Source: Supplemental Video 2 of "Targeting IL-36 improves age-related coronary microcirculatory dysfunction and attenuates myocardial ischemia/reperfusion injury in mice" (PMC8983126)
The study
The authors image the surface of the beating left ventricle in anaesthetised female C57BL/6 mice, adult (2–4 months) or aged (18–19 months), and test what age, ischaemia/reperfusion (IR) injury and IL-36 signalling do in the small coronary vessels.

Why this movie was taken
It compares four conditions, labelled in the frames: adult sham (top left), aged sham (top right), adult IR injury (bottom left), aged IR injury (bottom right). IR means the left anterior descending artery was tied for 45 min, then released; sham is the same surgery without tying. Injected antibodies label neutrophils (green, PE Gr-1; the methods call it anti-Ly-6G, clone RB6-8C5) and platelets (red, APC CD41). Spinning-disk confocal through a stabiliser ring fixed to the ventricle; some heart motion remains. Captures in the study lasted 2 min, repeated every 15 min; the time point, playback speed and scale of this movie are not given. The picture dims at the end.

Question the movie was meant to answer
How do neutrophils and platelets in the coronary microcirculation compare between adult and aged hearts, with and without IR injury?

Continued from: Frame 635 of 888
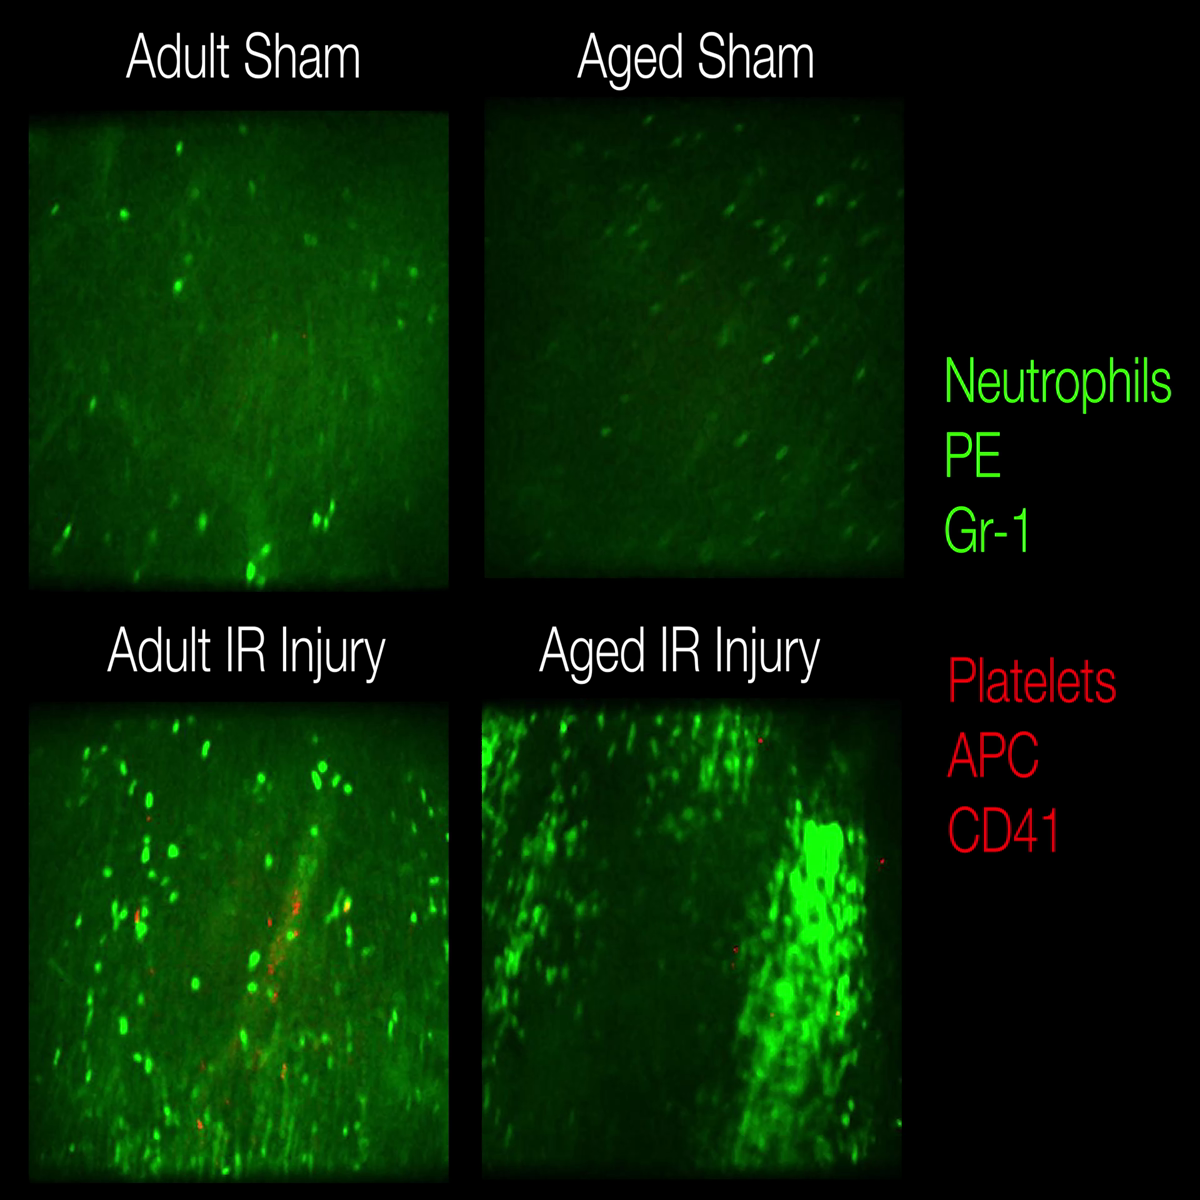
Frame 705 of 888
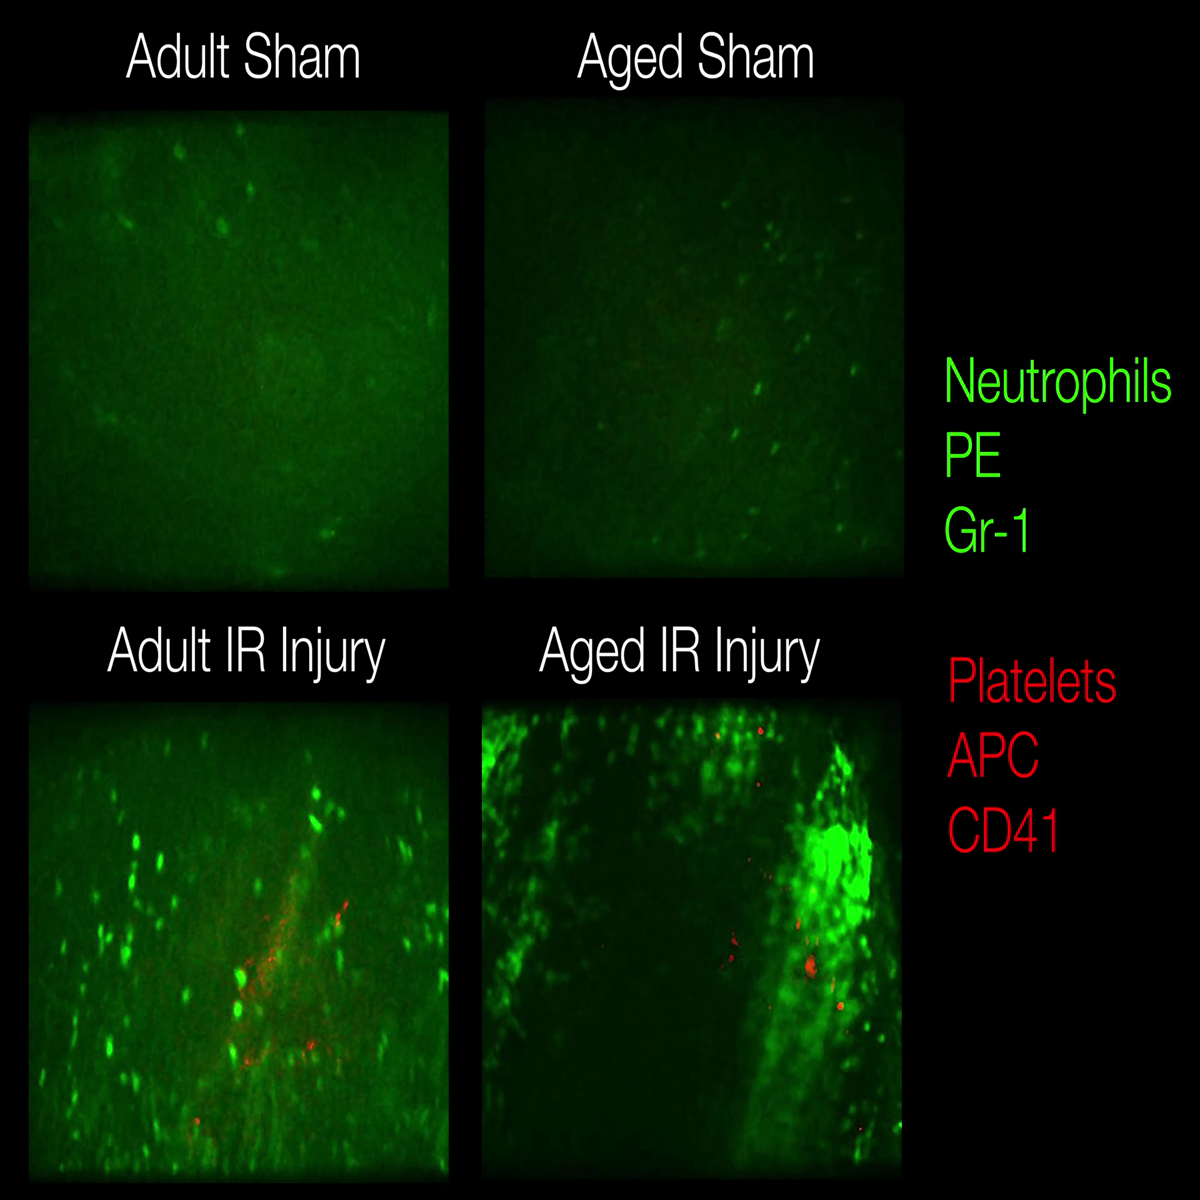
Neutrophils in the aged IR heart stay lodged as the tilting ventricle brings different parts of the same mass into focus. The band is first sharp along its length, then mainly at its lower end as the opposite group dims, then full again, and finally sharp at its upper end. The crosswise streak returns with the lower-band view, as before, favouring a fixed branch vessel. CD41-positive platelets fill the tissue beside the band most strongly at about frame 673, over a lower-band view, and are gone again within a few frames. Two spots within the band recur at nearly the same sites across different views, one now as a larger patch, suggesting retained platelet aggregates; growth cannot be separated from better sampling, nor binding to neutrophils shown.

In the adult IR heart, neutrophils thin out and return around the track while the bright platelet spot persists, all as in the first showing of this recording.

The sham hearts drift through focus independently. At their sharpest in this interval the aged heart shows about 80 separate neutrophils and the adult, in repeated views, just under 40, a roughly twofold baseline difference.

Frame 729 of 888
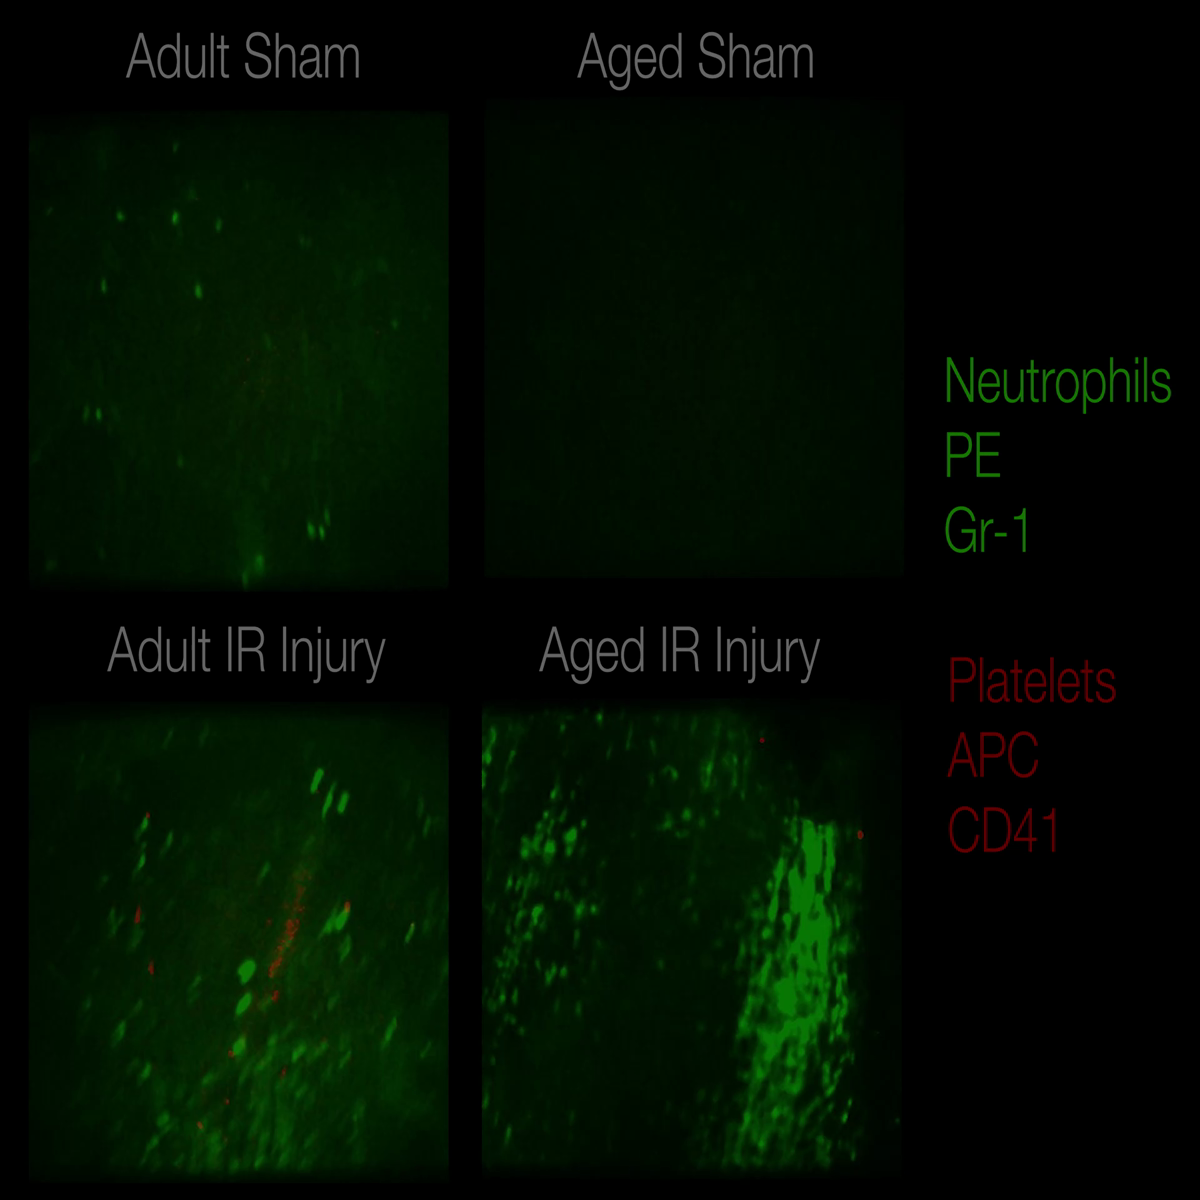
Neutrophils in the aged IR heart remain lodged to the end of this interval. The band is first most packed at its upper end, then resolves along its length into close columns, which fits cell-filled parallel vessels moving through focus. CD41-positive spots beside the band return briefly in their familiar arrangement, almost vanish, and show again, while one or two spots within the band recur near the same sites. The larger patch seen before is not sustained, so it gives no evidence of aggregate growth.

In the adult IR heart, neutrophils drop out as platelet spots multiply, then return around a linear platelet track, repeating frames 361–387. The bright platelet spot keeps its site; its overlap with a neutrophil still proves nothing about binding.

Aged sham neutrophils return in dozens, outnumbering the adult's. They end invisible while other hearts' cells still show through the closing fade, so focus was lost. The adult's lower-edge neutrophils recur, and a platelet spot near its upper cells appears at the same site as before, which fits lodging.

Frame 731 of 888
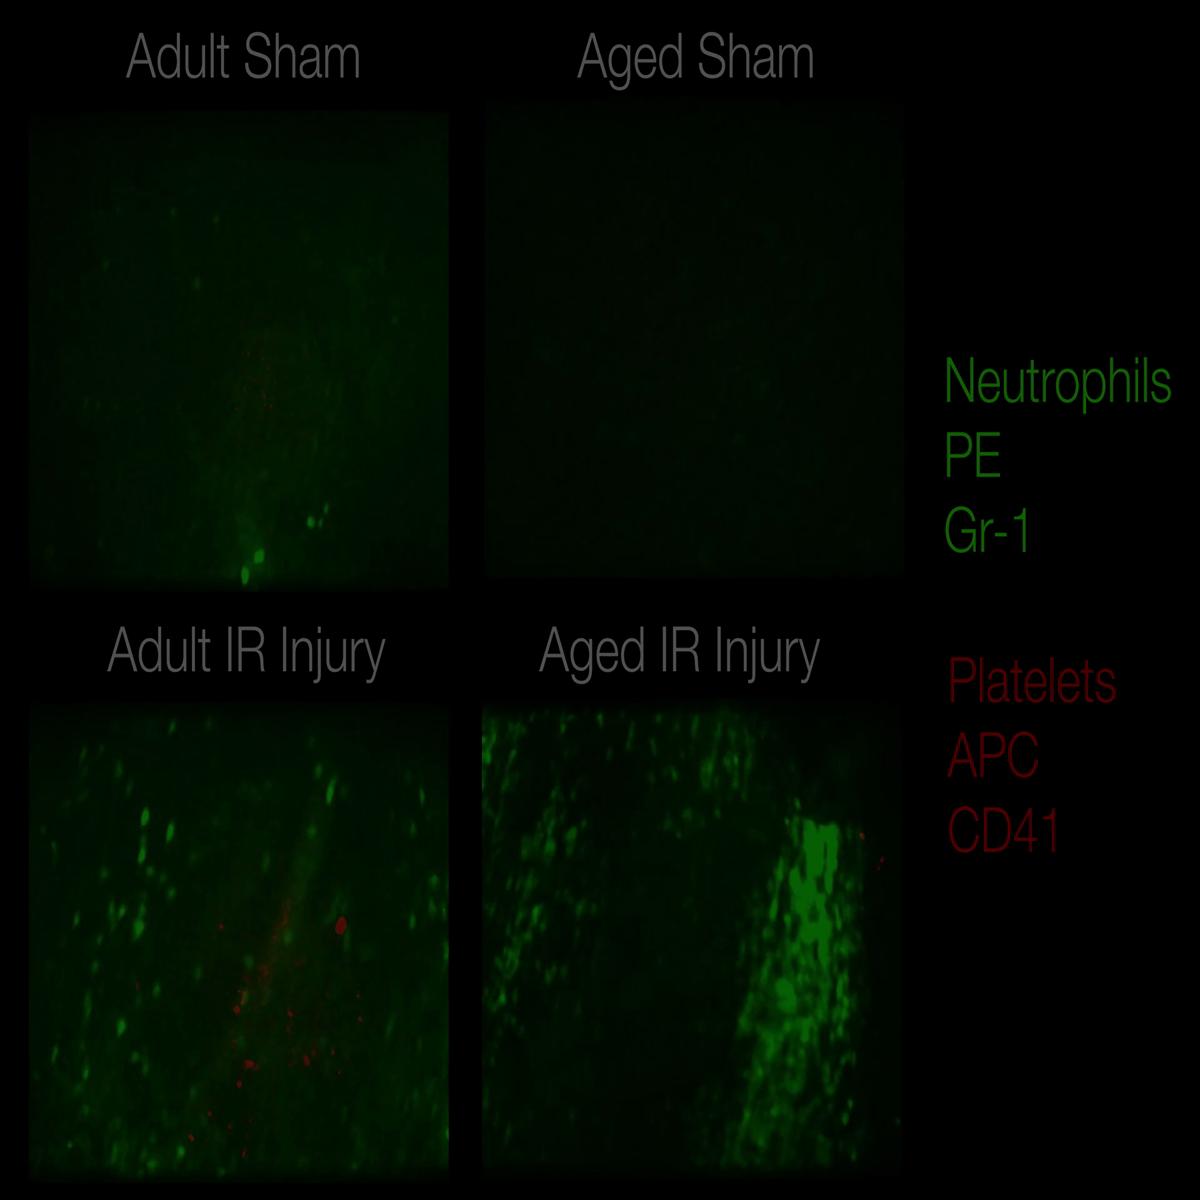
Neutrophils in the adult IR heart are lodged at more than one depth, as these two frames show for a second time: the pair repeats frames 387–389. The large cells along the platelet track fade within two frames, too many at once for release, while smaller, compact ones sharpen in rows on both flanks, as in parallel capillaries. CD41-positive spots cluster around the lower track, probably existing deposits. The faint Gr-1 streak along the track has been present through most of the recording and is probably antibody in the plasma, or blurred cells, inside that larger vessel. The bright platelet spot stays compact at its site without overlapping a neutrophil, and binding is still unproven.

In the aged IR heart, the neutrophil band is still lodged, tightest at its upper end; only two small platelet spots show outside its edge.

Adult sham neutrophils fade in their upper sites while lower-edge ones stay, fitting tilt. Aged sham remains out of focus and uninformative.

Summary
The ventricle's capillaries normally pass neutrophils and platelets, yet even sham hearts hold many adherent neutrophils [PMC6803816]. Ischaemia and reflow are known to add neutrophils and platelet microthrombi. From frame 179 to 731, the movie shows retained populations sampled in changing views by the beating heart: cells return to the same sites in all four hearts. Real-time rates cannot be given.

The adult recordings are shorter than the movie and repeat, adult IR from about frame 498 and adult sham from about 506. Their platelet views repeat sooner still, every 148 and 190 frames, over neutrophil views that do not match. Later adult frames are therefore not new evidence. Even where nothing repeats, platelet and neutrophil views vary almost independently, so overlap of the labels cannot be read as binding.

Counts of separate neutrophils, as medians with best-focused tenth of frames in brackets, were about 23 (33) in adult sham, 35 (72) in aged sham, 91 (118) in adult IR and 149 (169) in aged IR, where merging cells are undercounted. In aged IR a dense neutrophil band persisted throughout. Its neighbouring platelets appeared and vanished within a few frames, too reversibly for clotting and clearance. Neither recruitment, release nor blood flow was shown.

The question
For neutrophils the movie answers clearly within these four fields: aged IR exceeds adult IR, which exceeds both shams. Without injury, the aged heart shows about twice the adult's number when each is sharp; reversals, as at 503, are loss of focus. Bright platelet spots were present in every frame of both IR hearts and nearly absent from shams, apart from one spot at a fixed adult sham site. The adult IR field usually showed more bright platelet spots (median 13 against 5), but the aged field showed the largest brief displays (285, 673), so an age effect on platelets is unclear. One field per condition cannot establish a general effect.

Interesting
1. Aged IR neutrophils concentrate in a sharp band beside neutrophil-poor tissue. It may be many cell-filled capillaries or a larger vessel; in related female injured hearts neutrophils lay mainly in capillaries but sometimes clustered in larger vessels [PMC10518412]. Packing is certain; obstruction is not, since adherent neutrophils did not match unperfused areas in an earlier series, whereas platelet microthrombi did [PMC6803816]. Labelling endothelium and perfused plasma, with depth stacks gated to the heartbeat, would separate plugging, adhesion and leakage.

2. Adult IR platelets favour one track that also carries a faint, steady Gr-1 streak, probably a larger vessel, while neutrophils largely flank it. One bright platelet spot keeps its site in almost every frame; a neutrophil is there about four-fifths of the time, just as chance would give. I am confident of retention, and binding is untested. Simultaneous capture of both labels, then neutrophil depletion, would test it.

3. Adult sham neutrophils also return to fixed sites. The stabiliser is an unlikely cause, because sham hearts imaged without one held similar numbers [PMC6803816]; margination or the surgery remain possible. Unoperated hearts, fixed after antibody labelling, would provide a comparison.

